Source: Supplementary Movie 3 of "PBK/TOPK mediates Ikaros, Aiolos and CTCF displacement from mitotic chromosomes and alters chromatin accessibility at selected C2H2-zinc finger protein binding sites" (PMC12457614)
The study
The authors ask which DNA-binding proteins stay on chromosomes when cells divide, which do not, and how this is controlled. They tag Ikaros, a C2H2-zinc finger transcription factor of lymphoid cells, and follow it in living cells.

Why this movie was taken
It follows Ikaros in live cells without fixation, which can itself alter what stays on mitotic chromosomes. The cells are Abelson-transformed mouse preB cells, knock-in clone 2.1, homozygous for mNeonGreen fused to Ikaros at its own gene (Ikzf1 mNG/mNG). No inhibitor is described. Three panels show the same field: left, SiR-DNA, a live DNA dye (grey); middle, Ikaros-mNeonGreen (grey); right, merge with DNA magenta and Ikaros green. Spinning-disk confocal, 60x objective, z-stacks with 3 µm steps; whether a projection or a single plane is shown is not stated. Images were taken every 3 min; no clock is printed. Scale bar 5 µm.

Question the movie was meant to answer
Where is Ikaros relative to the DNA as a cell goes through mitosis, and does this change over time?

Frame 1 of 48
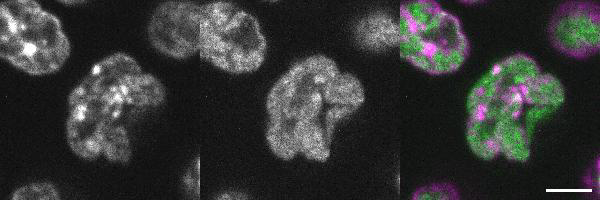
These are mouse preB cells, lymphoid progenitors kept dividing by Abelson transformation. Ikaros is a transcription factor that binds DNA through its C2H2 zinc fingers and helps set the lymphoid gene programme. Since both Ikzf1 alleles carry mNeonGreen, the signal reports the whole Ikaros pool at its native expression level, while SiR-DNA shows the chromatin. At mitosis, chromosomes condense and the nuclear envelope breaks down, so a factor that loses its grip on DNA can spread into the cytoplasm. For many zinc finger proteins, mitotic phosphorylation of the linkers between fingers is known to weaken DNA binding. The movie tests whether Ikaros leaves the chromosomes, and when it returns.

The central cell is still in interphase, or at most approaching mitosis: its large, deeply indented nucleus contains no separate condensed chromosomes. Ikaros fills this nucleus and is near background outside it, as expected with an intact envelope and active nuclear import. The compact DNA foci are probably chromocentres, the clustered pericentromeric heterochromatin of mouse cells. Ikaros is not enriched there in proportion to DNA; it spreads through the surrounding chromatin and nucleoplasm, sparing darker pockets that may be nucleoli. Nuclear retention alone cannot tell bound Ikaros from freely diffusing protein. Neighbouring nuclei also retain Ikaros.

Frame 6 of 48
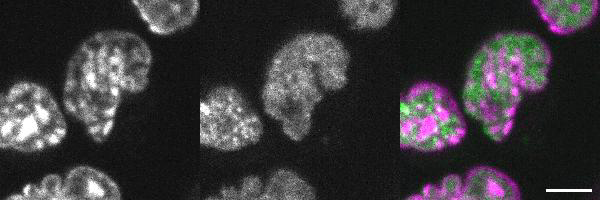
The central cell stays in interphase, with its nuclear envelope closed and Ikaros inside. By the end of these 15 minutes its DNA has shifted from scattered foci to coarser, streak-like strands, but the local contrast of the chromatin has not risen, so condensation towards prophase is not shown. The nucleus turns and folds, and the streaks are more simply folded chromatin in a new optical section. A large DNA-poor hollow in one lobe, seen early on, is no longer visible; it could be a nucleolus or a fold that has moved out of focus.

Ikaros remains nuclear, with the cytoplasm at about a tenth of the nuclear level, so its confinement is intact. Within the nucleus it is finely grained and does not sharpen along the DNA strands; it is at most about 15% higher over the densest DNA than around it. This fits a nucleoplasmic pool, binding at many dispersed sites, or both.

The neighbouring nucleus holds Ikaros in small bright clusters that show no consistent preference for or against its large DNA foci, so the pattern varies between cells. The repeated nuclear reshaping probably reflects cell movement and a soft lymphoid nucleus.

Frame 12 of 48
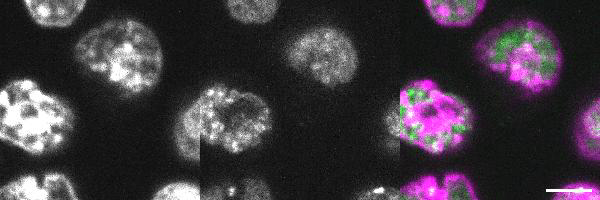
The central cell is still in interphase, with its envelope closed and Ikaros inside. Within 6 minutes the streaky DNA gives way to separate foci, and 12 minutes later the chromatin is still not resolving into chromosomes. The streaks therefore reversed, as expected of folded chromatin passing through the section and not of progressive condensation. The nucleus loses its long lobe and rounds as the cell shifts, which fits a soft nucleus turning or being reshaped. Ikaros briefly shrinks to a small disc inside a wider, blurred DNA signal, then recovers in 3 minutes; the nucleus probably drifted out of focus, so this is not protein loss.

In the neighbouring nucleus, DNA foci appear as one large connected mass bordering hollows poor in both DNA and Ikaros, probably chromocentres clustered around nucleoli. Ikaros stays in bright clusters that are neither concentrated on this mass nor confined outside it. In fixed lymphocytes Ikaros has often been reported at pericentromeric heterochromatin; these live cells show no clear enrichment there.

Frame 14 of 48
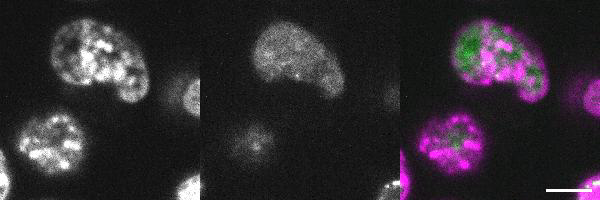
The central cell still shows no condensed chromosomes, and Ikaros is held inside a closed nucleus; late interphase and the earliest prophase cannot be told apart here. Its nucleus extends a lobe again within 6 minutes, so the earlier rounding was reversible, as expected if this soft nucleus is bent and turned as the cell moves. The DNA forms separate foci, with no rise in local contrast to suggest condensation.

Ikaros now spreads almost evenly through this nucleus, including a DNA-poor region in its broad end. That region is therefore unlikely to be a nucleolus that excludes Ikaros, and the even spread suggests a sizeable nucleoplasmic pool, although it cannot separate free protein from brief DNA binding. A bright Ikaros spot beside the indentation is mostly gone 3 minutes later, so it may be a small cluster that left the focal plane.

The neighbouring nucleus abruptly loses most of its Ikaros signal, but its DNA dims too and Ikaros does not appear in the cytoplasm. The cell probably moved out of focus; release from chromatin at mitotic entry is not shown.

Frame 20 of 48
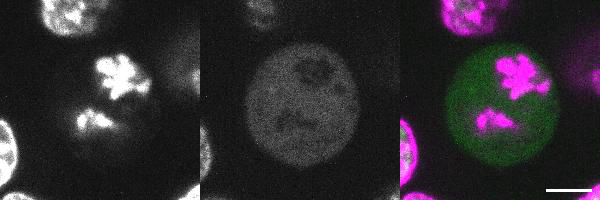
The central cell enters mitosis, and Ikaros leaves the nucleus as the envelope breaks down. The chromatin first thickens while Ikaros stays nuclear, weaker over the densest DNA. Within the next 3 minutes Ikaros fills the whole rounded cell, about 13 µm across. The signal becomes dimmer and nearly even, as expected when a nuclear pool dilutes into the larger cell volume.

The condensed chromosomes now appear as dark shapes in the Ikaros signal and stay so for at least 9 minutes, with Ikaros over the DNA at about 60–80% of its cytoplasmic level. Ikaros is therefore depleted there, not merely un-enriched, so most of it has probably lost DNA binding. Linker phosphorylation could cause this: Ikaros linkers have been reported to be highly phosphorylated in mitosis, with loss of DNA binding (PMC4359306), but it is not tested here. Compact chromatin also excludes protein by volume, and a small bound fraction could be hidden.

The two unequal DNA masses are probably prometaphase chromosomes crossing the optical section. The cell has not elongated, so anaphase is unlikely.

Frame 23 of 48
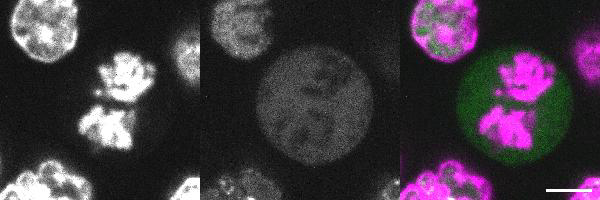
The central cell is in late prometaphase or metaphase, about 18 minutes after envelope breakdown, and its chromosomes are gathering. The two DNA masses become more equal and line up, and the gap between them narrows step by step from about 1.6 to 0.6 µm, with a small separate DNA piece beside it, while the cell stays round. Sister chromatids in anaphase would move apart, so this weighs further against anaphase. The simplest reading is a ring-shaped chromosome plate seen nearly edge-on, its hollow centre being filled as spindle microtubules gather the chromosomes; cell rotation could also contribute.

Ikaros remains spread through the whole round cell, and its dark areas follow the chromosomes as they change shape. Over the DNA it stays at about 70–80% of the cytoplasmic level. Its depletion is therefore sustained, with no visible rebinding, and the protein is still clearly present in the cell, so wholesale degradation does not explain its absence from DNA. Neighbouring interphase nuclei keep Ikaros inside, one in bright clusters, so dispersal accompanies this cell's mitosis rather than affecting the whole field.

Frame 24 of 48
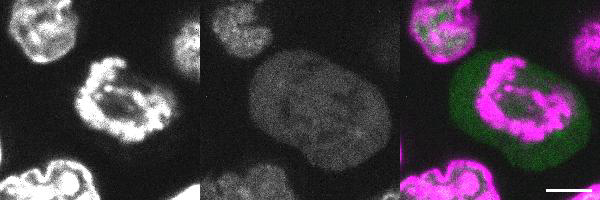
The central cell has probably entered anaphase. Within 3 minutes it changes from round to oblong, with a shallow indentation, and the chromosomes change from two nearly touching masses to an open ring around a DNA-poor centre. The ring is stretched along the same axis as the cell, and that axis runs across the line of the earlier masses. Those masses were therefore probably the two halves of a chromosome plate, and the ring's two arcs are probably sister sets moving apart, still joined at one side by trailing arms. A tilted plate alone would not explain the elongated cell.

Ikaros still fills the cell, including the space between the arcs, without outlining the DNA. Its depletion over chromosomes is now faint and patchy, at about 90% of the cytoplasmic level, but no Ikaros spots stand out on them. Thinner, spread chromosomes with Ikaros above and below could explain the fading; partial rebinding is possible, but enrichment on DNA would be needed to support it. If sisters are already separating, their separation comes before visible rebinding. Neighbouring interphase nuclei still retain Ikaros.

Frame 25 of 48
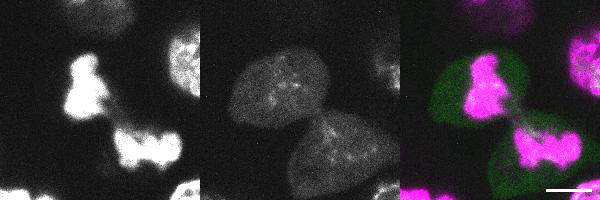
The cell is dividing, and part of its Ikaros is returning to the chromosomes. Within 3 minutes two dense DNA masses have separated along the long axis of the cell and a deep furrow leaves only a narrow neck between the daughters, so this is late anaphase or telophase. Faint DNA near the neck may be lagging chromatin, though out-of-focus signal is possible.

Ikaros has switched from depletion to enrichment over both DNA masses: it averages about 1.6 times the cytoplasmic level there, and small bright spots stand out above that. Its return in both daughters argues for regulated rebinding, strongest at selected sites, perhaps pericentromeric repeats, although no centromere marker tests this. Falling Cdk1 activity and phosphatases could restore zinc-finger binding; in HeLa cells, zinc-finger linkers lose their mitotic phosphorylation gradually during telophase (PMC4359306). More than half of the Ikaros in the section still lies off the DNA, and the chromosomes are still compact, so the spots are better explained by local binding than by bulk nuclear import.

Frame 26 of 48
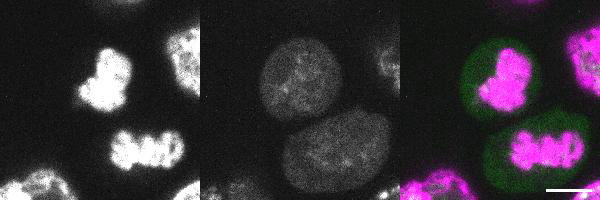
The two daughters complete furrowing and round up while their chromosomes remain condensed, so this is telophase. The neck between them is no longer visible. Abscission usually takes longer, so a thin midbody bridge may persist outside this section. The faint DNA near the neck is gone as well, so any lagging chromatin has either rejoined a main mass or left the focal plane.

Ikaros stays associated with chromatin in both daughters, as spots and broader patches over the lobed DNA, and averages 1.5–1.7 times the cytoplasmic level. This second consecutive time point supports real rebinding. The spots look fewer and softer while the average holds, so bound Ikaros may be spreading from the first sites, although spot brightness depends on the section. About half or more of the Ikaros in the section still lies off the DNA, so bulk nuclear import has not visibly taken over. Binding before bulk import fits gradual recovery of DNA affinity as mitotic phosphorylation is reversed, which is not tested here.

In the upper daughter, a dark oval lacks both Ikaros and DNA; it is probably an organelle or vacuole that excludes the protein, so not every Ikaros-poor area marks chromosomes.

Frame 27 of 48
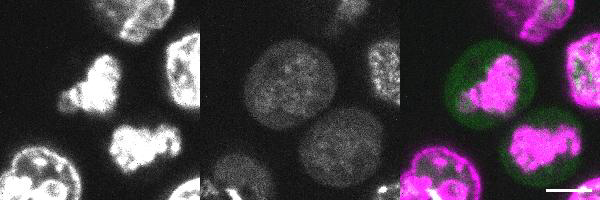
Both daughters are still in telophase, and Ikaros keeps its partial enrichment on chromatin while its pattern smooths. The lower daughter rounds up from an oblong shape, so the cells continue recovering after furrowing. Their DNA stays dense and lobed, with no clear return to interphase foci. A paler piece at the edge of the upper daughter's chromatin could be loosening chromosomes, or material slightly out of focus.

Ikaros is finely mottled over the DNA in the upper daughter, and its brighter spots have softened in the lower one. Its average over chromatin is unchanged, at 1.5–1.6 times the cytoplasmic level in both, so the lost contrast is not release. Binding may be spreading over more sites, or the first bright sites may hold Ikaros only briefly; a change of section could add to the effect. The earlier dark chromosome shapes have not come back.

Ikaros still fills both cytoplasms, whereas the neighbouring interphase nucleus is brighter and speckled. Nuclear import therefore has not yet concentrated the pool, either because the envelopes are incomplete or because import has only just begun.

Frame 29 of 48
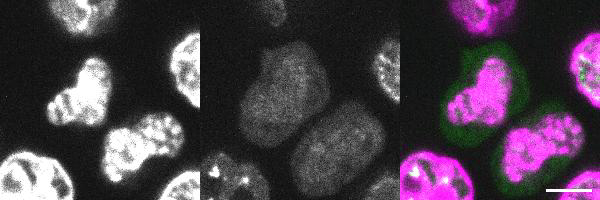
The daughters are leaving mitosis: their chromatin is starting to decondense, about 12 minutes after the furrow was first seen. The lower daughter changes first, with one DNA lobe swelling over 6 minutes into separate foci in a paler background, probably chromocentres re-emerging. The upper daughter's side lobe opens into thick strands with gaps, while its main mass stays dense, so decondensation is uneven. Both cells also lose their round shape, consistent with relaxation of the mitotic cortex.

Ikaros enrichment grows with this opening. Over the chromatin it now averages about 1.7 times the cytoplasmic level in the upper daughter and about 1.8–2.0 times in the lower, compared with 1.5–1.6 six minutes earlier. Because the chromatin area has also expanded, well over half of the Ikaros in the section now overlies it. A few soft spots remain in the lower daughter. Binding at newly opened sites and early import through re-forming envelopes would both give this, and Ikaros still fills both cytoplasms, so recovery is only partial.

In a neighbouring interphase nucleus, very bright Ikaros spots overlap DNA-rich areas, so Ikaros can concentrate at dense DNA in some cells.

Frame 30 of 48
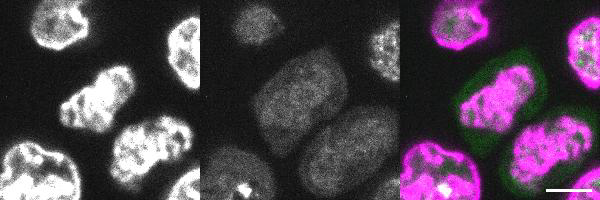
Decondensation now spreads through both daughters. In the upper one, the main DNA mass that was still solid 3 minutes ago gains paler gaps at its far end and along its lower side, leaving only a dense core. In the lower one, gaps now run through both lobes. The two daughters are therefore catching up with each other, as expected when condensin activity and mitotic histone marks decline together, although rotation may exaggerate the change.

Ikaros continues to gather over the chromatin at nearly the same rate in both daughters. A mottled, brighter zone follows the DNA, at about 1.8–1.9 times the cytoplasmic level in the upper daughter and 1.9–2.0 times in the lower. In the lower daughter the earlier soft spots have blended in, which makes its enrichment look more even but not weaker. A broad rise fits either early import through re-forming envelopes or binding at many newly accessible sites; the frames cannot separate these. Ikaros remains plentiful in both cytoplasms, so recovery is far from complete.

The very bright Ikaros cluster in an interphase neighbour again overlaps dense DNA, which supports variation between cells.

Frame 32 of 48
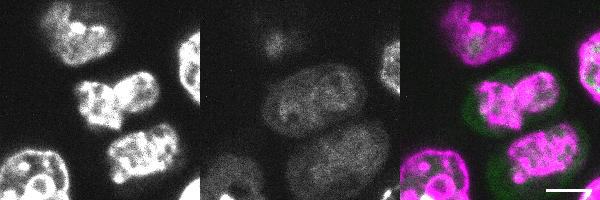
Ikaros is now about twice as concentrated over the chromatin as in the cytoplasm in both daughters, and in the upper one its distribution becomes more structured. After 3 minutes it shows scattered brighter spots; after 6 it forms patches in both lobes, interrupted by darker areas, one of them over dense DNA. A small round gap in the other lobe could be compact chromatin or a nucleolus beginning to re-form. Simple import of a free pool would probably look smoother, so binding at selected sites may contribute, although exclusion from dense DNA could also pattern a free pool.

The lower daughter has reached the same enrichment with a more even Ikaros pattern. The sisters therefore recover Ikaros together, and what differs between them is its arrangement, which may be partly optical. Both cytoplasms still hold Ikaros, so nuclear import remains incomplete. Both chromatin masses change outline, with a deeper notch in the upper one.

In an interphase neighbour, DNA rings a hollow that lacks Ikaros, supporting a nucleolus wrapped in heterochromatin.

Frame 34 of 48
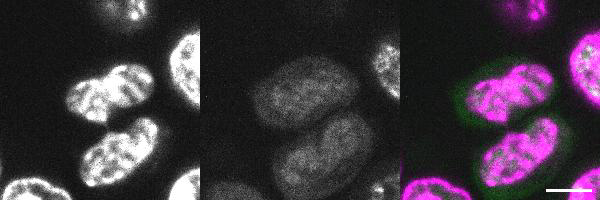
Both daughters hold Ikaros at about twice its cytoplasmic level over these 6 minutes, and its edge becomes clearer in the lower one. There the even enrichment sharpens into a two-lobed zone that matches the notched chromatin outline, set against a dimmer cytoplasm. A boundary this closely matched to the nucleus suggests that the re-formed envelope is now importing and retaining Ikaros, although binding to decondensing chromatin would give a similar outline. The level itself does not rise measurably in either sister.

The upper daughter keeps its enrichment, but its patches change. After 3 minutes, rounded Ikaros-poor gaps are clear in both lobes, at least one near a DNA-poor area, so re-forming nucleoli are plausible. In the next 3 minutes they fade, while the DNA appears as dense bands with paler gaps. The nucleus has probably turned in the section, so the smoother Ikaros is weak evidence for lost binding, and the earlier patches are weaker evidence for site-selective binding.

Both cytoplasms still hold Ikaros, and the interphase neighbour's nucleus remains brighter and speckled, so recovery is incomplete.

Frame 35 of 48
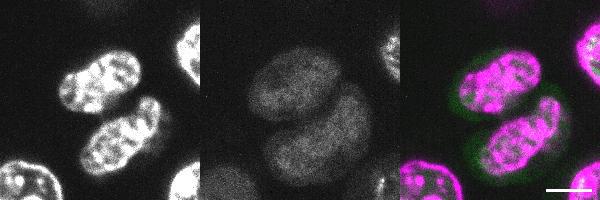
Both daughters continue into early G1: their chromatin opens further, while Ikaros makes no clear further gain in the nucleus. In the upper daughter, the thick DNA bands break into smaller clumps with paler gaps between them. In the lower, a finer DNA network with a defined edge appears in the broad lobe, as expected if heterochromatin is settling against a re-formed envelope, though turning of these soft nuclei could add to both changes.

Ikaros stays about twofold enriched over chromatin in both sisters. In the lower daughter, the two-lobed outline seen 3 minutes ago blurs into a more even, mottled signal as the cell curves around its sister. Its nuclear level has not dropped, and faint DNA beside the narrow lobe suggests part of the nucleus lies out of focus, so lost import or binding is not shown.

The interphase neighbour with a DNA rim and compact foci now holds dim, even Ikaros, lower than in the daughter nuclei. It is probably the nucleus that showed very bright clusters about 15 minutes earlier, so clusters can leave the section or disperse. Full recovery need not produce bright clusters, and depletion of the cytoplasm is a better guide to it.

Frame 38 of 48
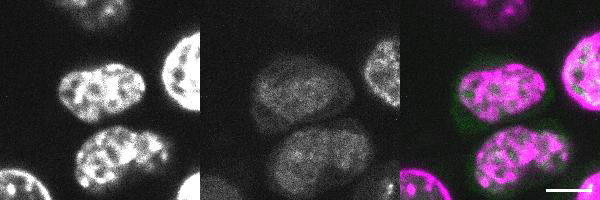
Ikaros resumes its rise in both daughter nuclei after a plateau, about 39 minutes after the furrow was first seen. Over these 9 minutes its nuclear level goes from about 2 times the cytoplasmic level to about 2.3 in the upper daughter and 2.7 in the lower. In the upper daughter, the nuclear zone stands out from a dimmer rim of cytoplasm, and by the end its edge follows the DNA closely. The lower daughter regains its two-lobed Ikaros outline within 6 minutes and keeps it, so the earlier blur was probably a change of section rather than lost import. Sustained enrichment in both sisters fits import and retention by re-formed envelopes, with DNA binding a possible contributor. Recovery is slow, and some Ikaros remains cytoplasmic.

Chromatin keeps opening into separate clumps around rounded, DNA-poor gaps, as expected in early G1. Several gaps contain Ikaros, so they are not all nucleoli that exclude it. The upper nucleus briefly shows small Ikaros-poor holes, but these fade as it turns.

The interphase neighbour now moving into view holds Ikaros in a bright network with little outside, a state the daughters have not reached.

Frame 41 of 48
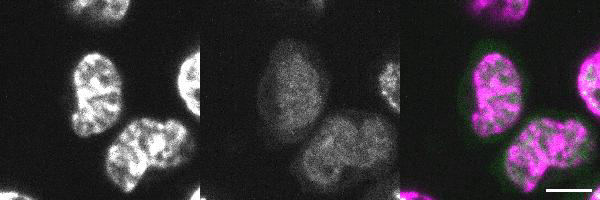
Both daughters hold the Ikaros they have regained in their nuclei, about 48 minutes after the furrow was first seen, and the upper one draws level with its sister at about 2.7 times the cytoplasmic level. The zone of higher Ikaros follows each nucleus as it turns and reshapes: the upper nucleus swings nearly upright, while the lower one's second lobe fades in both signals and returns within 3 minutes. Enrichment that travels with the nucleus fits retention by closed envelopes, with DNA binding still a possible contributor. A dim cytoplasmic pool remains, and the interphase nucleus before division held a ratio of about 8–10, so accumulation is slow and far from finished.

Thick DNA bands cross the upper nucleus, probably clustered heterochromatin brought into the section, yet Ikaros stays finely grained and does not mirror them. In the lower daughter, an Ikaros-poor area in the broad lobe recurs at three successive time points, making a re-forming nucleolus or compact domain more plausible than the earlier fleeting holes did. The interphase neighbour remains brighter and speckled, a pattern neither daughter has developed.

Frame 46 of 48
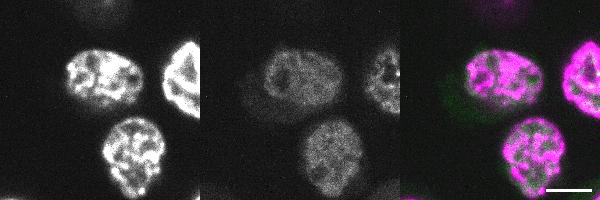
The daughters are settling into early G1, with Ikaros now mostly nuclear about 63 minutes after the furrow was first seen. In the lower daughter, the two-lobed nucleus becomes a compact, tapered one over about 9 minutes, and by the end Ikaros is about 4–5 times higher there than in the surrounding cytoplasm. The upper daughter, at about 3–4 times, keeps a dim cytoplasmic pool beside its off-centre nucleus. Import and retention are therefore well advanced but still short of the 8–10 times seen before division, and thinner cytoplasm in the section could exaggerate the lower cell's gain.

The upper nucleus develops a rounded Ikaros-poor area that persists through five time points as the nucleus turns, and finally appears as a hollow bordered by DNA. This is probably a re-forming nucleolus, more convincing than the earlier fleeting holes. A DNA-poor gap at the other end contains Ikaros. Outside the hollow, Ikaros does not avoid the dense DNA bands and by the end weakly follows the DNA, so it is not confined to the less compact nuclear space. Neither daughter has the right-hand neighbour's bright speckles, but another interphase neighbour passing through is also fairly even.

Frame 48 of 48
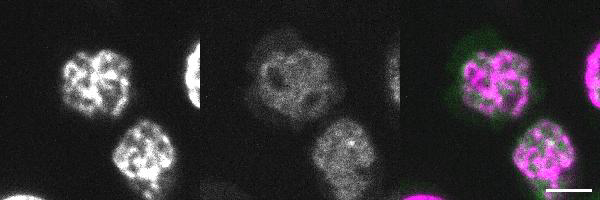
Both daughters end the movie in early G1 with Ikaros mostly nuclear, though not equally so, 69 minutes after the furrow was first seen. The upper nucleus pinches into two lobes and rounds again within 6 minutes, while Ikaros follows its outline and a dim cytoplasmic halo remains, so import is still incomplete there. Its persistent Ikaros-poor area now partly overlaps DNA, so it may combine a nucleolus with surrounding heterochromatin. A second, DNA-poor gap also lacks Ikaros and is another nucleolus candidate.

In the lower nucleus, an Ikaros spot stands at about twice the nuclear average at both time points, beside or partly over a DNA focus. This may be a cluster like those in speckled neighbours, formed by local binding, but a similar spot was visible about 18 minutes earlier without lasting, and one spot could simply have entered the section.

Overall, Ikaros leaves condensed chromosomes at mitotic entry, returns to chromatin by late anaphase or telophase at about 1.6 times the cytoplasmic level, then builds up slowly in the nucleus as chromatin opens. Neither nucleus has regained the 8–10-fold enrichment seen before division. The mechanism, including linker phosphorylation, remains untested here.

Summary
Ikaros, a zinc finger transcription factor, stays nuclear in interphase through import, retention and probably DNA binding. In this preB cell it remained inside the deeply indented nucleus, at about 8–10 times the cytoplasmic level, until about 45 min. At about 48 min the envelope broke down and Ikaros diluted through the rounded cell, while the condensed chromosomes became Ikaros-poor shapes (about 60–80% of the cytoplasmic level) until at least 66 min. The chromosomes gathered into a plate seen nearly edge-on with a hollow centre, and by 69 min the cell had elongated with its chromosomes in an open ring, probably early anaphase. Anaphase onset therefore falls at about 66–69 min.

At 72 min a furrow was present and Ikaros had switched to enrichment over both DNA masses, about 1.6 times the cytoplasm on average with brighter spots, although more than half of it still lay off the DNA. The spots softened by 78 min, but the enrichment did not fall. It grew as chromatin opened from about 84 min, reached about twofold in both daughters by 93 min, paused, and rose again from about 105 min. At 141 min Ikaros was mostly nuclear in both early G1 daughters, about 3–4 times the cytoplasmic level, with a cytoplasmic halo still around the upper nucleus. Reversible loss of DNA affinity, perhaps through linker phosphorylation (reported for mitotic Ikaros, PMC4359306), would fit this cycle but is untested here.

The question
The movie answers this clearly for bulk Ikaros in one dividing cell, and partly for DNA binding. Ikaros shares the nucleus with DNA before mitosis (frame 1), is dispersed and depleted over condensed chromosomes (frames 17–23), and is enriched on chromatin in late anaphase or telophase (frames 25–27). It then builds up in the nucleus without an intervening loss (frames 29–48). Its relation to DNA therefore does change with time.

A small or brief bound fraction in early mitosis could be hidden by the surrounding protein. In frame 24, probably early anaphase, depletion is faint but no spots are present, so visible rebinding starts within the next 3 minutes. During later exit, overlap cannot fully separate binding from import. The three other recorded clones show the same order, with depletion in anaphase and enrichment one frame later, but the later build-up runs at different rates, so the timing here is not general.

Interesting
1. Ikaros is enriched on chromatin, with bright spots, while more than half of the pool is still cytoplasmic (frames 25–26). Some sites, perhaps pericentromeric repeats, may recover binding first. I am fairly sure of early local binding and unsure of the sites. A live centromere or major-satellite marker with faster, full-volume imaging would test this; single-molecule tracking would measure binding.

2. Full nuclear recovery is slow: the fast first step on chromatin is followed by a gradual rise over more than an hour, and neither daughter regains the interphase ratio (frames 25–48). The sisters rise closely together until late, when the lower one appears to lead, which focus may exaggerate. Import capacity, envelope closure or persistent phosphorylation could limit the rise. I am fairly sure of the slowness. An NLS reporter and an envelope marker, quantified in many divisions, would separate these causes.

3. Some interphase neighbours hold bright Ikaros clusters, whereas others and the new daughters are mostly even, and one neighbour probably shows clusters at some times and none at others. Clusters may form later in the cell cycle, vary with cell state or drift through the section. The variation is clear, its cause is not. Tracking cells through a full cycle with an S-phase marker and full volumes would test this.

